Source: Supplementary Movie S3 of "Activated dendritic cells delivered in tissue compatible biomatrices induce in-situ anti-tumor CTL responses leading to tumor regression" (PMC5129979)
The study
The authors embed activated mouse bone marrow-derived dendritic cells (DCs) in fibrin gels ("biomatrices"), implant these in tumour-bearing mice, and test how DCs delivered this way affect tumours and immune cells.

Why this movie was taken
It is part of the live imaging of cells inside the gel. In the co-culture described, activated DCs and splenocytes from tumour-bearing mice are entrapped together (DC:lymphocyte 1:5), the gel is held in agarose and covered with medium. DCs are labelled with Q Dots (red) and lymphocytes with the dye CFSE (green). Imaging was on a DeltaVision microscope at 20×; the methods give one image every 5 min for 24 h, but the interval and span of this short clip are not stated. Single small field, no printed clock or scale bar.

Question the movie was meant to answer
How do lymphocytes behave over time near a DC inside the gel?

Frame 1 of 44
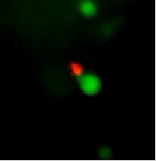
An activated dendritic cell (DC) and splenocytes from a tumour-bearing mouse share a fibrin mesh, which holds them in three dimensions while leaving lymphocytes room to crawl. An activated DC displays peptides on MHC and costimulatory ligands such as CD80 and CD86. In lymph nodes, T cell contacts with such cells range from brief, mobile scanning to synapse-like arrest, depending on how much antigen is shown (PMC6743022). The movie asks whether lymphocytes in the gel approach, hold on to or leave the DC.

This opening image is not the start of the sequence. It is an exact copy of a much later frame, placed in front like a cover still, so it shows an encounter already well under way and says nothing about what happens next. In it, one lymphocyte lies against the DC. Its CFSE, which fills the cell, shows a rounded body narrowing to a short tip at the Q Dot signal, as in a cell polarised toward the DC, but one frame cannot tell whether it is arriving, attached or pulling away. Q Dots usually collect in endocytic vesicles, so the compact signal probably marks only part of the DC, whose unlabelled membrane may reach further. The slight signal overlap could be optical blur and does not prove a synapse. Other lymphocytes sit apart, the fainter ones probably at other depths. CFSE marks splenocytes generally, so the partner may be a T cell, but a B cell is possible.

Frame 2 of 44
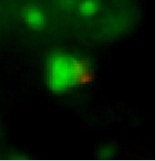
The time series really begins here, with a large CFSE-filled mass already pressed against the DC. Because the opening image was a copy of a later frame, the difference between the two is not a movement: nothing shows that a lymphocyte has just left the now-empty flank, that the mass has just arrived, or that another splenocyte has crawled into view nearby.

The mass covers about three times the area of the single rounded lymphocyte in the opening image. Two or more lymphocytes may be clustered on one side of the DC, or one may be spread out, with part of the signal blurred by depth. Several neighbouring splenocytes are also soft-edged, so depth blur is likely to contribute.

The DC's Q Dot signal lies in two patches, one overlapping CFSE. Its vesicles may be distributed in different parts of the cell, or a lymphocyte may lie over or under part of it. The DC therefore starts the series in apparent contact with at least one lymphocyte, but how long that contact has lasted is unknown.

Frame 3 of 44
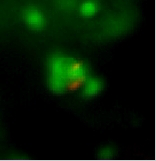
A lymphocyte appears to be moving from the DC's far side to its near flank, which had been empty. The large CFSE mass resolves into an elongated body on the far side and a compact, brighter one cradled between the two Q Dot patches, while a further rounded body appears on the near flank. CFSE gained on the flank closely matches what the far side loses, so the flank body most likely came out of the cluster, not from elsewhere. The compact and flank bodies could be two cells, or two parts of one cell in passage.

The Q Dot patches have shifted toward the far side and sit on opposite sides of the compact body. The DC may be folding processes around it, carrying vesicles along, which would enlarge the contact area for receptor sampling. A lymphocyte crawling over the DC, or engulfment of a dying one, could look the same in this projection. Distant lymphocytes have barely moved, so the activity is concentrated at the DC, though nothing yet shows that any contact is stable or antigen-specific.

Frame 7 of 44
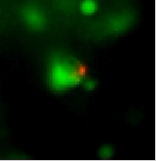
A lymphocyte appears to squeeze past the DC, out to the near flank and then back to the far side. First the compact body between the Q Dot patches vanishes while the flank lymphocyte swells and brightens, and the patches close into one band. A CFSE bridge then forms along the DC's lower edge. The far mass brightens as the flank body shrinks to a small remnant, as if cytoplasm were streaming through a narrow neck with the tail, perhaps the uropod, following last.

Actomyosin contraction probably drives this, with the nucleus the hardest part to push through. The DC's vesicles shift as the cell passes, ending mostly at its outer edge. The dim far mass persists throughout, so a second lymphocyte probably sits there; two cells changing depth in opposite directions could mimic the transfer.

The compact and flank bodies I counted separately earlier may be parts of one cell, and engulfment now looks less likely. So far this looks like mobile scanning of the DC rather than a stable, arrested synapse.

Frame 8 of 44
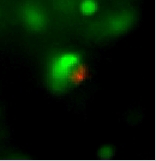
The lymphocyte appears to have pulled in its tail and kept crawling, now curving around the DC's upper edge. The small CFSE remnant on the near flank is gone, as expected if it was the uropod of the cell that squeezed past, though a separate small cell leaving focus would look the same. The brightest CFSE has moved from the lower far side to a compact, elongated body above the DC. Its cytoplasm has probably gathered again after the narrow passage, and a shift into focus may add to the brightness.

The dim mass stays on the far side, which supports a second, slower lymphocyte there, although it could be the trailing part of the same cell. The DC's Q Dots spread back across the space where CFSE had overlapped them, so its vesicles probably relaxed inward as the lymphocyte moved off. The thin dark gap between the two signals may be unlabelled DC cytoplasm, so contact could persist. The contact site keeps moving, which still favours scanning over arrest.

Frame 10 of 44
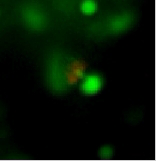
The lymphocyte reverses and crosses the DC again, back to the near flank. Its bright body first moves down onto the DC, overlapping the Q Dots, while a small, dim CFSE protrusion appears on the flank beyond. By the next frame the body is there, compact and rounded, and a small CFSE spot remains between two Q Dot patches. Protrusion, body and remnant in that order fit a leading edge probing ahead, actomyosin pushing the nucleus and cytoplasm after it, and a uropod trailing. Two cells changing depth could still mimic this, but less easily a second time.

The DC's vesicles part around the remnant, much as they did around the compact body earlier, so the lymphocyte may be reusing one groove or gap in the DC; a path over its surface is also possible.

The dim far mass stays behind, so it is probably a separate lymphocyte rather than this cell's trailing part. Repeated crossings without leaving suggest the lymphocyte is loosely tethered to the DC while it scans.

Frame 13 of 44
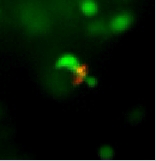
The lymphocyte pauses on the near flank, then squeezes back across the DC, caught this time in mid-passage. Its body first rounds up as the remnant between the Q Dot patches withdraws and the DC's vesicles close into one band. A thin, curved CFSE protrusion then reaches along the DC's upper edge while the body still waits behind. One interval later most of the cytoplasm lies beyond the DC as a crescent, joined by a narrow neck to a small bulb on the near flank. This near-continuous dumbbell makes two cells changing depth much less likely. Actin polymerisation probably extends the front, and myosin contraction behind drives the body through.

The Q Dots again part around the neck, supporting a reused passage, though this could be a tight fibrin pore beside the DC. The crescent's hollow side may wrap around unlabelled DC body, or another cell. The dim far mass coexisted with the rounded lymphocyte, so it is probably separate; its fading may reflect depth or bleaching.

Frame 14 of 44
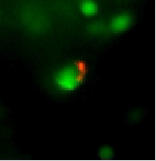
The lymphocyte has apparently completed its fourth crossing, counting its first passages out to the near flank and back. It has pulled its rear through and swung down along the DC's far side. The bulb on the near flank and the neck are gone, and most of the CFSE now fills one broad, rounded body. This is what we would expect if the nucleus had cleared the narrow point and the cortex then relaxed, letting the cell regain its width.

The body now lies where the crescent had its hollow, so my suggestion that the hollow held DC body or another cell is weaker, though the lymphocyte may be passing above or below something there. It also covers the dim far mass, leaving only a faint fringe, so that second cell coming into focus could add to the signal.

The DC's vesicles close again into one band curving along the lymphocyte's side, with slight overlap at its lower end. The DC probably reshapes around its partner or is pushed aside by it. They remain closely apposed, but a lasting synapse would need this position to hold.

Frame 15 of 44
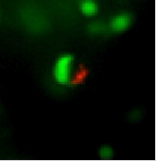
The lymphocyte does not settle where it had rounded up. It stays on the far side but slides back up along the DC, stretching into a bright, elongated body with a tip bent over toward the DC. Renewed actin-driven polarisation probably reshapes it, though a shift into focus may add to its sharpness and brightness. This speaks against an arrested synapse at the previous site.

The DC's vesicles move down and inward, forming a dimmer, slanted patch that nearly meets the lymphocyte's lower end. Above that, a dark wedge separates the two signals. Unlabelled DC cytoplasm could fill it, which revives the idea, weakened in my last note, that the lymphocyte curves around DC body; a real gap is equally possible. The shared flat lower border looks like an image artefact, so it should not be read as a membrane.

The dim far mass shows again below the lymphocyte, supporting a separate, slower cell.

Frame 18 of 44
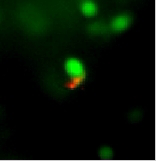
The lymphocyte keeps probing the DC's upper side without arresting, then closes in on it. It first gathers into a compact dome near the DC's upper end, leaving faint CFSE beneath, then stretches out again alongside the Q Dot band with a dark gap between them. By the current frame it has rounded into an oval and moved over to the DC. The gap is gone, and a thin CFSE rim curves down the outer edge, overlapping the Q Dots. This repeated change of shape fits actin-driven protrusion alternating with myosin contraction.

The DC's vesicles move down and toward the far side, so the lymphocyte may be pushing the DC aside, or the DC may be drawing a process under it. If unlabelled DC cytoplasm filled the gap, it has been displaced or covered.

The rim may be a leading edge starting another crossing, or a wider contact. Overlap in depth could mimic either, so this is not yet evidence of a synapse or membrane transfer. Distant lymphocytes stay put.

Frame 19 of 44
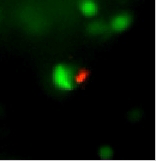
The lymphocyte backs out of its close overlap with the DC and swings down along the far side instead of crossing again. Its compact oval becomes an elongated body with a tapered lower end, so it has probably repolarised, with myosin contraction pulling in the old front as actin builds a new one. The CFSE rim over the Q Dots is gone, so my suggestion of a leading edge starting a crossing now fits at most an aborted attempt. A widening, lasting contact, or CFSE-labelled membrane left on the DC, also looks less likely.

The DC's vesicles gather into one compact patch, back up and toward the near flank. This fits a DC process recoiling once the lymphocyte stopped pressing on it, though the DC could have moved actively.

Dim CFSE fills much of the space between the bright body and the Q Dots. It may be a thin or out-of-focus part of the lymphocyte, or the second cell, so contact may persist.

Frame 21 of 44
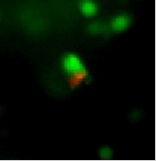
The lymphocyte turns back from its descent along the far side and presses onto the DC's upper side again, so it is still scanning. Partway through it holds two extensions: a blunt CFSE lobe pointing away from the DC, and a broad side overlapping one of two separated Q Dot patches. Competing fronts like these would fit a cell repolarising, though the lobe could be a pressure-driven bleb or a retracting rear. The lobe is then gone, and the cell is a compact, bright oval tapering onto the DC's outer edge, with faint CFSE just beyond it on the near flank.

The DC's vesicles become dimmer and shift slightly toward the far side, but not downward. This is a much smaller displacement than when the lymphocyte last pressed in, so it gives only weak support for mechanical coupling, and an active DC response or a depth change could explain it. My "aborted attempt" may have been only a pause, because the tip and faint outer signal resemble the protrusion before an earlier crossing; blur over the DC remains possible. The dim far mass persists, still separate.

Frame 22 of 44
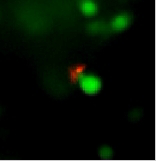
The lymphocyte has crossed the DC again, its fifth apparent passage, and now sits on the near flank as a compact, rounded body. The tip and faint CFSE seen there just before were therefore probably its leading edge, so the earlier "aborted attempt" now looks more like a pause before crossing. The nucleus and most of the cytoplasm moved through within one interval. The rounding fits a cortex relaxing after a squeeze, though the route itself was not caught.

A short CFSE taper still points into a notch between two arms of Q Dot signal, probably the uropod or a remaining adhesion. The DC's vesicles have shifted up toward where the lymphocyte came from. The DC may be recoiling once the pressure lifts, or the lymphocyte may have pulled it backward while hauling itself forward.

The dim far mass has not followed, which again supports a separate cell. Changing sides while staying in apparent contact still favours tethered scanning over an arrested synapse.

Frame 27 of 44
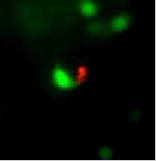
The lymphocyte waits on the near flank, rounded and in apparent contact with the DC, then makes its sixth apparent crossing. During this pause, its longest near-stationary spell so far, a faint CFSE extension spreads over the Q Dots while the body barely moves. A thin second protrusion then reaches beneath the DC's lower end. One interval later the body is on the far side, tapering back toward that end, probably through its uropod or a remaining adhesion.

The slow step is apparently choosing a front. Actin probably drives the probing, and once one protrusion finds a way through, actomyosin quickly hauls the nucleus after it. A brief receptor-driven stop could also explain the wait, but its end argues against lasting arrest.

This protrusion passes under the vesicles rather than between them, so my idea of one reused groove in the DC weakens. A fixed pore in the fibrin, with the DC shifting beside it, remains possible. The vesicles again end up compact and slightly toward the side the lymphocyte left, supporting mechanical coupling.

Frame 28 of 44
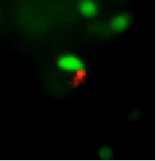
The lymphocyte releases the DC's lower end and swings up along the far side to its upper end, exchanging one contact site for another within a single interval. The CFSE taper below the DC is gone, so it was a short-lived uropod or adhesion. The body now lies lengthwise above the DC, with a new, blunter taper meeting the brightest Q Dot patch. The lymphocyte has probably repolarised, with myosin contraction freeing the old attachment while actin builds a front. The new taper may be that front, starting another crossing, or a trailing attachment; its direction of travel cannot be read yet.

The DC's vesicles shift down, and a dim tail spreads into the space the lymphocyte left. They moved the same way when it pressed on the upper side before, which supports mechanical coupling, though the DC may be extending a process itself. The dim far mass stays behind, again as a separate cell. Contact continues, but still as mobile scanning.

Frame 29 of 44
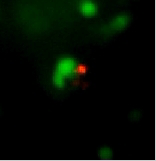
The lymphocyte holds back from crossing and repolarises on the far side. The taper that met the DC's upper end has retracted, so it was not the front of an immediate crossing. The body is now broader and dimmer, and a blunt CFSE limb runs down the side away from the DC. Actin may be building a new front there, although a trailing rear, or the dim second cell coming into focus behind it, could look similar.

The DC's brightest vesicles have moved up into the space the taper left, while two faint patches remain below. This again fits recoil after pressure lifts, but the separation suggests the DC is also being stretched, either by adhesion to the lymphocyte or by its own process extending. Slight signal overlap at the flank suggests continued contact.

One distant lymphocyte, static until now, dims and appears elongated toward a faint neighbouring signal. It may be starting to crawl, or shifting in depth.

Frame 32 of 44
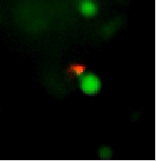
The lymphocyte reverses again and makes its seventh apparent crossing, ending on the near flank. It first draws in the limb and spreads broadly against the DC, with faint CFSE reaching between two Q Dot patches. It then gathers into a bright oval above the DC, with a thin CFSE edge along the DC's outer side. One interval later it is round and across, tapering back to the Q Dots, probably through its uropod or an adhesion. As before, probing precedes a fast transfer, which fits actin exploring and actomyosin then hauling the nucleus. The limb was therefore not a lasting front, as I had suggested. The passage itself was not caught, so its route is unclear.

The DC's vesicles are pushed down, then end up higher and drawn toward the side the lymphocyte left, again supporting mechanical coupling. The dim far mass stays behind. The distant lymphocyte that had begun to dim loses its bright body almost completely within the next interval, leaving only faint elongated signal. That is too sudden for bleaching, and its neighbours keep their brightness; it may have left the focal depth, crawled away or released its dye.

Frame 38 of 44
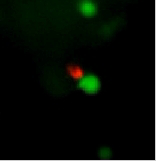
The lymphocyte now stays on the near flank for its longest pause so far, rounded and almost stationary, but it keeps reworking its contact with the DC. The taper left from the crossing withdraws almost completely, then a new one forms, persists for several frames and shortens again. The first was probably a retracting uropod, while the second looks more like a renewed actin-driven probe or an adhesion under tension. By the current frame, a blunt CFSE lobe instead points below the Q Dot patch, much as a protrusion did before the fifth-to-sixth pause ended in a crossing.

T cell receptor signalling can make T cells stop and round up, so this wait could be a brief receptor-driven arrest. The shifting contact site argues against a settled synapse, however. In the last two frames the cell also loses about a sixth of its CFSE while its brightest neighbour stays steady, so something in this cell, and not only the illumination, is probably changing.

The DC's vesicles stay mostly in one compact patch, moving only modestly, while the lymphocyte's body is still. This supports the lymphocyte's crossings driving the larger displacements, though some movement remains that may be the DC's own. The dim far mass remains in place.

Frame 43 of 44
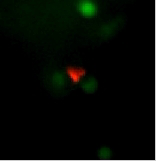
The lymphocyte goes on losing CFSE over several intervals and never completes its usual crossing. A small CFSE spot first appears above the DC, perhaps a probe or shed fragment, while the body dims. The body then tapers toward the DC, and one interval later a broad extension runs from it beneath the DC. The link disappears, leaving a shrunken dim body on the near flank and a new, similarly dim one where the extension had reached.

The brightest distant lymphocyte keeps its signal, so bleaching or uneven lighting is unlikely. The near body keeps a sharp edge as it fades, which argues against simple focus loss. Membrane rupture could release labelled protein, so the long rounded pause may have preceded damage rather than receptor-driven arrest. Division could explain the rounding, the dumbbell and the paired bodies, but CFSE halves per cell at each division (PMC6446909), so two daughters should together keep the total; here only about a quarter remains, unless much of the cell lies out of focus. The far body is probably a piece of this cell, because the dim second mass is still visible around it.

The DC keeps its label in a patch that becomes triangular and shifts down and back by about a third of a lymphocyte's width per interval. That is as far as during crossings, with no bright body squeezing past, so the DC may also move by itself. Nothing here shows that it caused the change.

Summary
A fibrin gel holds an activated DC and CFSE-labelled splenocytes together while leaving room for crawling. One lymphocyte apparently shuttles repeatedly around or through the DC's neighbourhood. It makes about seven apparent crossings, completed by about frames 4, 7, 10, 14, 22, 27 and 32. Small protrusions usually precede rapid transfer of the body, sometimes through a narrow neck (frame 13). This fits actin-driven probing followed by actomyosin contraction. The DC's vesicles are displaced, then rebound, so the partners may be mechanically coupled. A dimmer, blurred mass, probably a slower lymphocyte, stays on the far side but fades about sixfold over the clip. After a long rounded pause (frames 32–38), the mobile cell loses CFSE progressively from about frame 37, and by frame 43 two small dim bodies remain, holding about a quarter of its earlier signal.

Frame 1 is an exact copy of frame 36, and frame 44 repeats frame 43, so the real series is frames 2–43 and no rearrangement occurs between frames 1 and 2. If the 5-min interval applies, it spans about 3.4 h, but this is unconfirmed.

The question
Partly answered. One lymphocyte stays close to the DC for most of the clip, changing sides, shape and apparent contact site rather than settling. Frames 10, 13, 18, 22, 27, 28 and 32 show this best. The pause at frames 32–38 is the nearest thing to arrest, and it leads into signal loss by frame 43. Most distant lymphocytes barely move, so behaviour near the DC differs from that elsewhere, although neighbouring cells may be immobile for other reasons. The movie does not establish membrane contact, antigen recognition, T cell identity, activation, division or recruitment. It follows one DC, with no control and limited depth information; some distant cells come into or go out of focus, especially in the first ten frames.

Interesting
1. The lymphocyte repeatedly crosses without leaving. It could be tethered by adhesion, or confined to a fibrin cavity beside the DC. Confidence in the shuttling is moderate to high; in its cause, low. Image fibrin and membranes in 3D, block LFA-1/ICAM-1, and compare antigen-loaded DCs, unloaded DCs and beads.

2. The DC's vesicles shift during the lymphocyte's approaches and crossings, and move roughly half as far per interval while it pauses. They also shift strongly in frames 41–43, when no bright body squeezes past, so the DC may reshape actively as well as being deformed. Confidence is moderate for the association and low for the cause. Label DC membrane and actin, track fibrin displacement, and inhibit myosin II in each cell type separately.

3. The lymphocyte rounds up, then dims over frames 37–43 without its edge blurring. Membrane rupture fits; division alone does not explain losing three quarters of the total signal, and part of the cell leaving focus remains possible. A distant lymphocyte, away from this DC, loses most of its signal even faster (frames 28–30), and a stationary one does so in another clip of the paper, so the loss need not involve the DC. Slow bleaching is too weak to explain it. Confidence in death is low. Use z-stacks, a caspase reporter and a membrane-impermeant dye, with DC-free and reduced-light controls.

